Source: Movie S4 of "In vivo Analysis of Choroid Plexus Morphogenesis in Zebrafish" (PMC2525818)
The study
The authors use the enhancer-trap zebrafish line SqET33-E20 ("Gateways"), which expresses GFP in the roof of the hindbrain, to follow the formation of the fourth ventricle choroid plexus in living embryos, and compare normal embryos with mutants affecting Notch and Hedgehog signalling.

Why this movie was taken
It belongs to the description of normal development and shows a Gateways control embryo from 48 to 66 hours post fertilization (hpf). Single panel, dorsal view, anterior towards the bottom-right corner. GFP is shown in greyscale; the GFP-positive cells in the roof of the fourth ventricle include the tela choroidea, the primordium of the choroid plexus. The embryo is anaesthetised, treated with PTU to prevent pigmentation, and held in agarose at 28°C. Each frame is a reconstruction of a confocal z-stack, 15 min apart; the printed clock runs from 0 to 1065 min. Two consecutive recordings of the same embryo are joined. The blue line, drawn by the authors, marks the side facing the cerebellum. No scale bar is printed.

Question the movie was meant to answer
How do the position, arrangement and extent of the GFP-positive cells in the fourth ventricle roof change, if at all, over this period?

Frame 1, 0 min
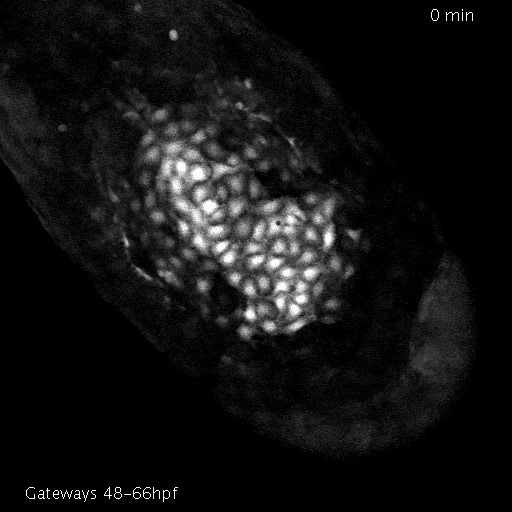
The roof of the hindbrain is a thin epithelium stretched over the fourth ventricle. Part of it, the tela choroidea, gives rise to the choroid plexus, the secretory epithelium that in mature vertebrates produces much of the cerebrospinal fluid and forms a barrier between blood and that fluid. In mammals this tissue derives from the dorsal midline neuroepithelium and matures into a folded epithelium over a vascular core. The Gateways insertion makes roof cells express GFP, so living cells can be followed as the primordium takes shape. The movie asks whether these cells stay as a broad sheet or rearrange, and it provides the normal reference for the Notch and Hedgehog mutants.

At 48 hpf the primordium is still a broad, continuous sheet rather than a compact plexus. Roughly a hundred GFP-positive cells tile the roof, rounded to polygonal, each brightest at its centre, probably where the cell body is thickest around the nucleus. Expression is uneven: a strongly labelled central territory widens toward the cerebellum, flanked by dimmer, sparser cells and by a dark gap on each side. One gap already holds a very faint cell, so a gap in the label need not be a hole in the epithelium. The dimmer cells may express less GFP or lie deeper where the roof curves down. A single frame cannot show whether any cells are moving.

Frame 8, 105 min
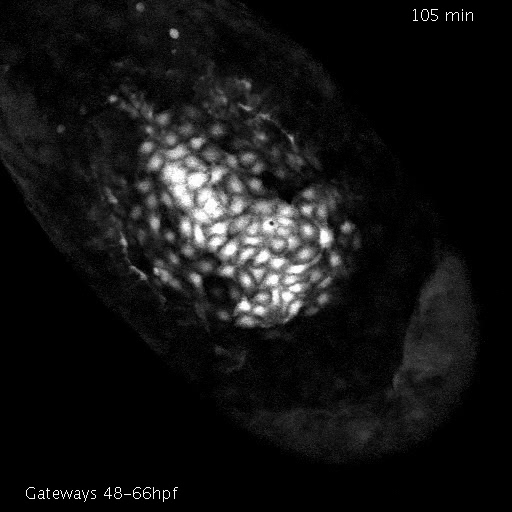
The roof epithelium is beginning to draw together while remaining a continuous sheet. Along the margin facing the cerebellum, the outermost GFP-positive cells shift inward by about two thirds of a cell diameter, while cells at the hindmost part of the bright territory edge forward by about a quarter. Thin labelled structures beside the roof barely move, so embryo drift alone does not explain this. Displacement falls off smoothly from one end of the sheet to the other and many neighbours stay together, suggesting that the sheet moves as connected tissue rather than as freely migrating cells.

Packing tightens in the bright central territory, where several cell outlines merge, and some cells near the cerebellar margin look more elongated. Tension or local rearrangement within the sheet could produce this; thickening or curving of the roof would also make cells overlap in the projection. Cells in the centre and flanks also brighten by a little over a tenth, so rising GFP probably helps to hide outlines. Dimmer flanking cells and both lateral gaps persist, so the primordium has not yet condensed. No division or cell loss is clearly resolved.

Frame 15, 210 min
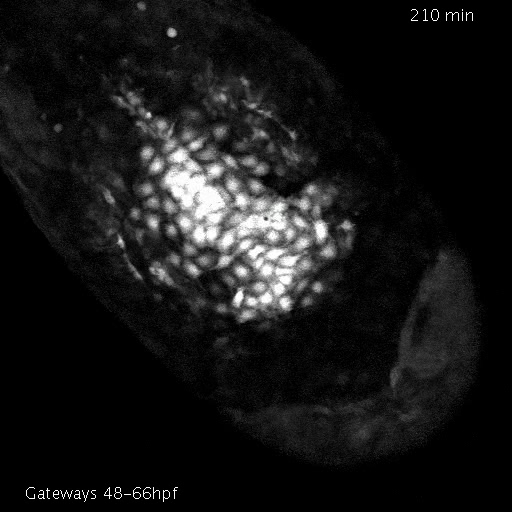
The roof epithelium keeps contracting slowly along the head-tail axis while staying intact. Cells along the cerebellar margin retreat by roughly half a cell diameter or more, and several hindmost cells edge forward. Part of the retreat is embryo drift, because distant labelled spots shift the same way by a smaller amount, but drift cannot bring the two ends toward each other.

A small dark spot in the bright territory moves rearward with its neighbours, supporting the view that the sheet travels as connected tissue. Near the cerebellar margin, many cells are elongated across the head-tail axis, as expected if the sheet is shortening along it. The bright hind cluster merges further, probably through crowding or overlap in depth, though rising GFP could also contribute.

The flanks change less: the gap on one side narrows and its edges become less distinct, while the opposite gap persists. Narrowing toward the midline is therefore still slight, and no division or cell loss can be followed with confidence.

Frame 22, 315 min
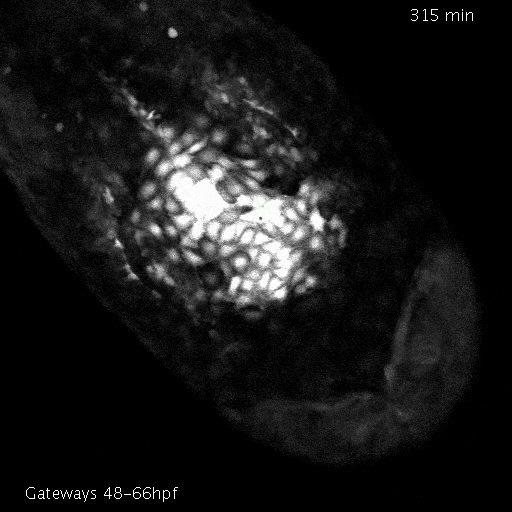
The roof epithelium keeps shortening, and its cells now concentrate into two very bright foci. Most of the movement comes from the cerebellar side: margin cells retreat by about two thirds of a cell diameter, the dark spot further back moves by less than half as much, and hindmost cells edge forward by about a third of a cell. Spots behind the roof hardly shift, so whole-embryo drift contributes little. The hind edge of the optic tectum, beyond the cerebellum, also comes rearward by somewhat less than the margin, so tissue ahead of the roof is moving too. The gradient within the sheet still means that its front part is compacting, beyond being carried rearward.

The hind cluster has fused into a patch with no visible cell outlines, and a second forms around the dark spot. Crowding or thickening is likely, but dimmer flank cells have brightened by about a fifth, so rising GFP contributes as well; saturation hides cell number and depth in the foci. Late in the interval a narrow dark slit opens between the foci, perhaps a fold or weakly labelled cells rather than a tear.

Beside the persistent lateral gap, several cells lengthen along the head-tail axis, suggesting local tension along that edge. Flanking cells remain dispersed, so narrowing toward the midline still lags.

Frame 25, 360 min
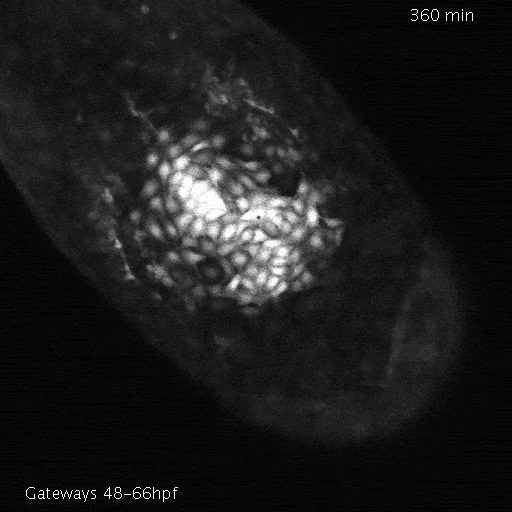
The roof epithelium remains one continuous sheet and changes little over these 45 minutes, a short interval in which it keeps shortening at much the same rate as before. The cerebellar margin and the dark spot shift rearward by only a fraction of a cell diameter, as expected for the time elapsed.

From 345 min the labelled cells look dimmer against a higher background, which fits the join between the two recordings. Cells in the centre, in the flanks and in the structures beside the roof all lose about the same fraction of their brightness, so this should not be read as GFP loss. With less saturation, individual cell outlines reappear in the hind cluster, so its cells are crowded but still distinct. The slit between the two foci is no longer visible, which argues against a lasting tear, though a changed focal range could also hide it.

The persistent lateral gap looks sharper and slightly larger, and the dim, dark-ringed cell in the opposite flank stands out more. Either could reflect local rearrangement or the new imaging settings. Dispersed flanking cells show that the primordium has still not condensed toward the midline.

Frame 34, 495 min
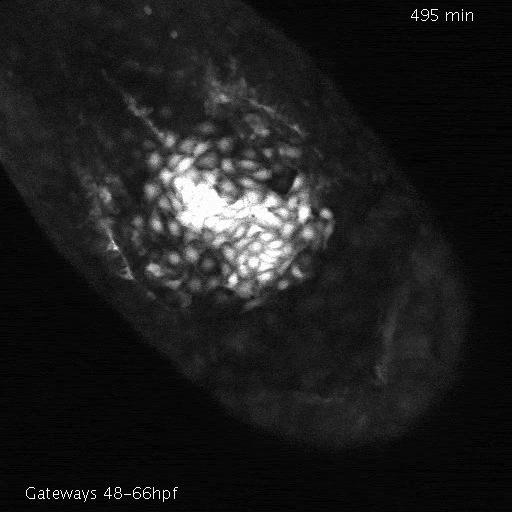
The roof epithelium goes on shortening slowly, and its two bright foci join into one band. Margin cells on the cerebellar side retreat by most of a cell diameter, the dark spot by about a third, and hindmost cells edge forward by about a third. Spots behind the roof move little, so drift does not explain the retreat, although the hind edge of the optic tectum also comes rearward by about two thirds as much as the margin.

The hind cluster spreads forward and, from about 450 min, progressively bridges to cells near the dark spot, hiding their outlines again. Flank cells brighten by about a tenth, nearly as much as the central cells that can still be measured, while unlabelled tissue hardly changes. Rising GFP therefore probably adds to the crowding as the dispersed sheet begins to concentrate centrally.

The lateral gap shrinks slightly and the dark-ringed cell in the opposite flank becomes less distinct, suggesting local rearrangement, yet many flank cells stay dispersed. Behind the roof, a thin labelled process joined to the hind edge can be traced farther tailward; it may be extending, gaining GFP or coming into the imaged depth.

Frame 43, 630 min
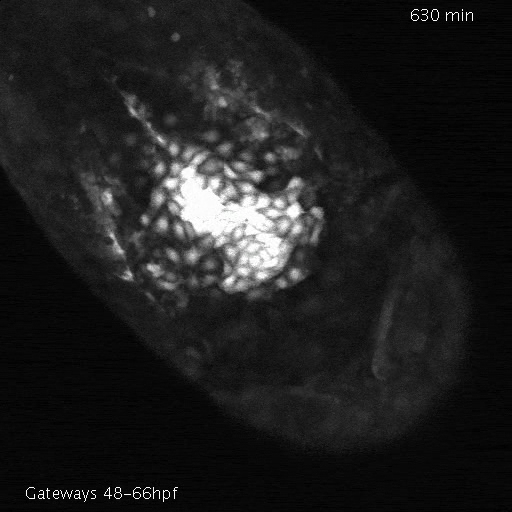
The roof epithelium continues its slow shortening, and its strongly labelled cells now form one crowded band from the hind cluster toward the cerebellar side. This time the hind end moves most: hindmost cells advance by more than half a cell diameter, while margin cells facing the cerebellum retreat by only about a quarter. Spots behind the roof drift slightly forward, so drift accounts for part of the hind advance and masks part of the front retreat; the two ends still approach each other by most of a cell diameter.

The band strengthens gradually, and cells near its front also begin to lose their outlines. Measurable cells in the flanks and centre brighten alike, by about a tenth, while unlabelled tissue stays nearly constant, so rising GFP probably acts together with crowding; saturation prevents separating their shares inside the band.

Flank cells on the side of the lateral gap shift inward by up to about a third of a cell, but others stay dispersed, so convergence toward the midline remains partial. The lateral gap becomes a rounded space around a faintly labelled cell, so it does not look empty. The hind process stays attached to the forward-moving edge and reaches no farther tailward, giving no support for continued extension.

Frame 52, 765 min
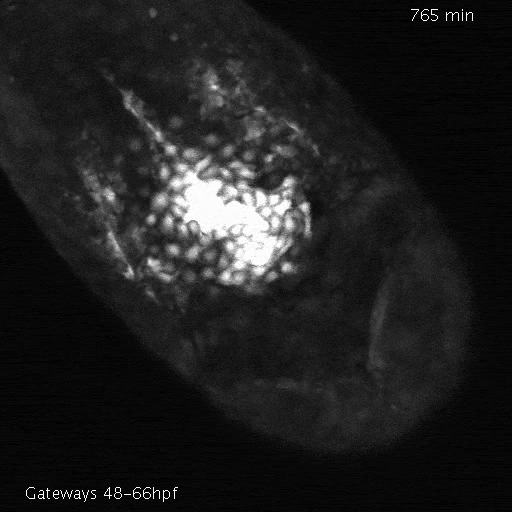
The roof epithelium keeps compacting, and crowding now reaches farther toward the cerebellum. Margin cells retreat by about two thirds of a cell diameter. Part of this may not be the roof's own movement, because the hind edge of the optic tectum also shifts rearward by more than half as much, while spots behind the roof hardly move. The hind part of the sheet still creeps forward by about a third of a cell, so both ends contribute, the front more.

The saturated band widens and joins the front cluster, whose outlines disappear in turn. Flank cells that can be followed brighten by about a tenth, no less than measurable central cells, so rising GFP as well as crowding probably pushes the band to saturation. At the front margin, a few cells remain stretched into a thin arc along the edge, perhaps under tension there.

Beside the hind cluster, some flank cells move inward by a fraction of a cell diameter. On the same side, the large dim cell loses much of its dark ring and is harder to see, probably as neighbours close around it, but it can still be followed. Outer flank cells stay scattered and the lateral gap, with its faint cell, persists, so condensation toward the midline is still incomplete.

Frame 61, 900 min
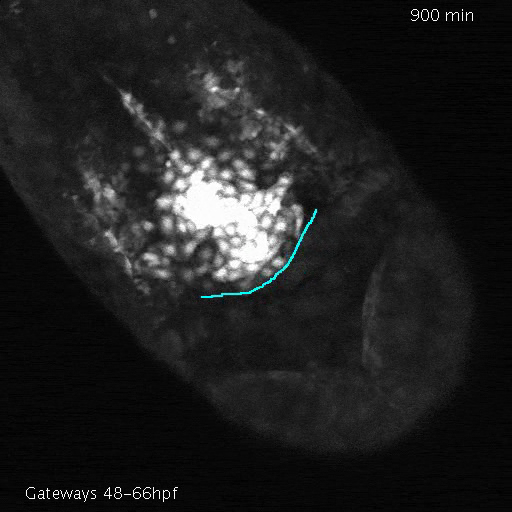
The roof epithelium continues to compact at a nearly steady rate. Cells facing the cerebellum retreat by roughly half a cell diameter, yet the hind edge of the optic tectum shifts rearward at least as far while spots behind the roof scarcely move. The front retreat could therefore partly reflect growth or movement of the midbrain and cerebellum. The hindmost cells edge forward by up to half a cell diameter, so the two ends still approach each other. The link between these cells and the hind process thins, perhaps through stretching or a change in depth.

The saturated band no longer expands, and some outlines near its front reappear. Measurable cells in both centre and flanks now brighten by only a few per cent, so the plateau probably reflects GFP levelling off rather than an end to the tissue movement. The thin arc of margin cells shortens and lies closer to the front cluster, consistent with gathering into the sheet.

From about 840 min, the dark-ringed cell in the flank opposite the lateral gap becomes clear again; it can be followed without a break, so one weakly labelled cell has kept its place among moving neighbours for hours. Scattered outer cells and the lateral gap with its faint cell persist, so midline convergence remains incomplete.

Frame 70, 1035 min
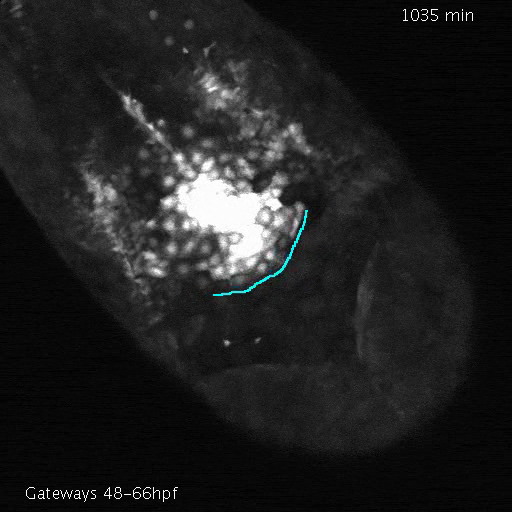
The roof epithelium keeps compacting slowly at its core. The saturated band fills in only slightly from about 945 min, and measurable cells in centre and flanks hardly brighten, so this small gain fits closer packing better than a general rise in GFP. Near the cerebellar side, a few cells now stand out as rounded profiles with dimmer centres, showing that the crowded tissue still contains individual cells.

The hindmost cells edge forward by about a quarter of a cell diameter while spots behind the roof barely move. The cerebellar margin retreats by nearly half, but the hind edge of the optic tectum shifts rearward at least as far, so little of that retreat can be assigned to the roof itself. The hind process is clearly joined to the sheet, so its thinned link was no lasting detachment.

A new dark notch opens beside the front cluster, between it and the projecting cells that border the old lateral gap; the old gap has meanwhile narrowed to a small space around a faint cell. From about 915 to 945 min, small bright spots appear over the cerebellar region and behind the roof and then barely move. They may be cells switching on GFP or resting microglia, which Gateways also labels (PMC5770639). Scattered outer cells remain: after 17 hours, condensation toward the midline is advanced but unfinished.

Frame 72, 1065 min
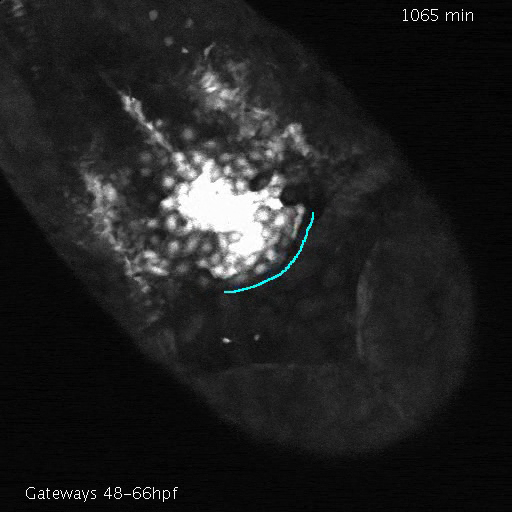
The roof epithelium changes little in these last 30 minutes, as expected for a slow rearrangement. The saturated core keeps its extent, apart from slight filling at its hind tip where neighbouring cells lose their outlines, and the hindmost cells advance only marginally. The cerebellar margin barely moves, and no more than the tissue farther toward the head; the drawn line was repositioned, so its shift is not cell movement.

Beside the core, the original lateral gap survives as a small oval with a sharp border and a faint cell inside, so it is probably a weakly labelled cell rather than a hole. A short bridge of labelled cells separates it from the younger notch at the front. Thin, stretched cells still line the front edge.

By the end, a broad sheet has become a dense central mass with a dispersed fringe. Cells that could be followed throughout end about half as far apart along the head-tail axis and about four fifths as far apart across it, so the sheet shortens far more than it narrows. Coordinated tissue movement with crowding or thickening of the cells probably drives this. GFP rose during much of the period and exaggerates the brightness of the core; proliferation cannot be excluded.

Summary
The hindbrain roof is a thin epithelium over the fourth ventricle, and its tela choroidea is the choroid plexus primordium. GFP marks roof cells, so their rearrangement can be followed. At 0 min, roughly a hundred labelled cells form a broad sheet, brightest centrally. From the start the sheet shortens along the head-tail axis as connected tissue, with the cerebellar side moving rearward and the hind end edging forward. Two bright foci at 315 min join into a band by 495 min, which extends toward the cerebellum by 765 min. The saturated band then stops growing for about two hours while the two ends keep approaching, leaving a dense core with scattered flank cells at 1065 min. Cells followed throughout end about half as far apart along the head-tail axis, but still about four fifths as far apart across it. This agrees with the description of these cells as spread over rhombomeres 2–6 and moving along the head-tail axis as they coalesce between 48 and 72 hpf (PMC2528000). The hind edge of the optic tectum also moves rearward throughout, so changes in the midbrain and cerebellum may account for part of the front retreat. Crowding or thickening probably drives the condensation; stacking into layers is less likely, because the zebrafish plexus epithelium is described as a monolayer (PMC2528000). GFP per cell also rises until about 765 min, in flanks and centre alike. Proliferation was not resolved.

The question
The GFP-positive cells do change: a broad sheet becomes shorter and concentrates into a dense central mass, while outer cells only partly converge on the midline. Comparing 0, 315, 495 and 1065 min shows this best; the approach of the two ends cannot be drift alone. The movie answers clearly for position and overall extent along the head-tail axis, but only partly for cell arrangement. Saturation and projection hide cell number, depth and neighbour exchange in the core, rising GFP makes the core look denser than movement alone would, and the recording join near 345 min makes brightness across it hard to compare. One embryo cannot show variability, and the mechanism remains open.

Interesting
First, a thin labelled process trails tailward from the hind edge. It begins as faint patchy streaks, is prominent by 315 min and is still joined at 1065 min. It is probably roof plate of the caudal hindbrain, since Gateways also labels roof plate and a small domain at the hindbrain–spinal cord junction (PMC5770639). Whether it anchors or supplies the sheet is a guess; photoconverting it, or cutting it by laser, would test this.

Second, branched labelled structures beside the roof start as thin lines and become broader and brighter by 900–1065 min. Their position fits the lateral radial cells of rhombomere 5 that the authors point out at 72 hpf in another movie of this study. Cells newly expressing GFP or tissue entering the imaged depth could explain the change, which is fairly clear; membrane labelling, neuronal and glial markers and full z-stacks would help.

Third, weakly labelled cells sit in the dark spaces on both sides of the sheet and stay recognisable for hours while neighbours close around them. They may be roof cells with little GFP, or cells of another kind. In another transgenic line some plexus cells lack the label (PMC2528000). I am fairly sure of their persistence, not of their identity; a membrane label for all cells would show whether the sheet is continuous there.

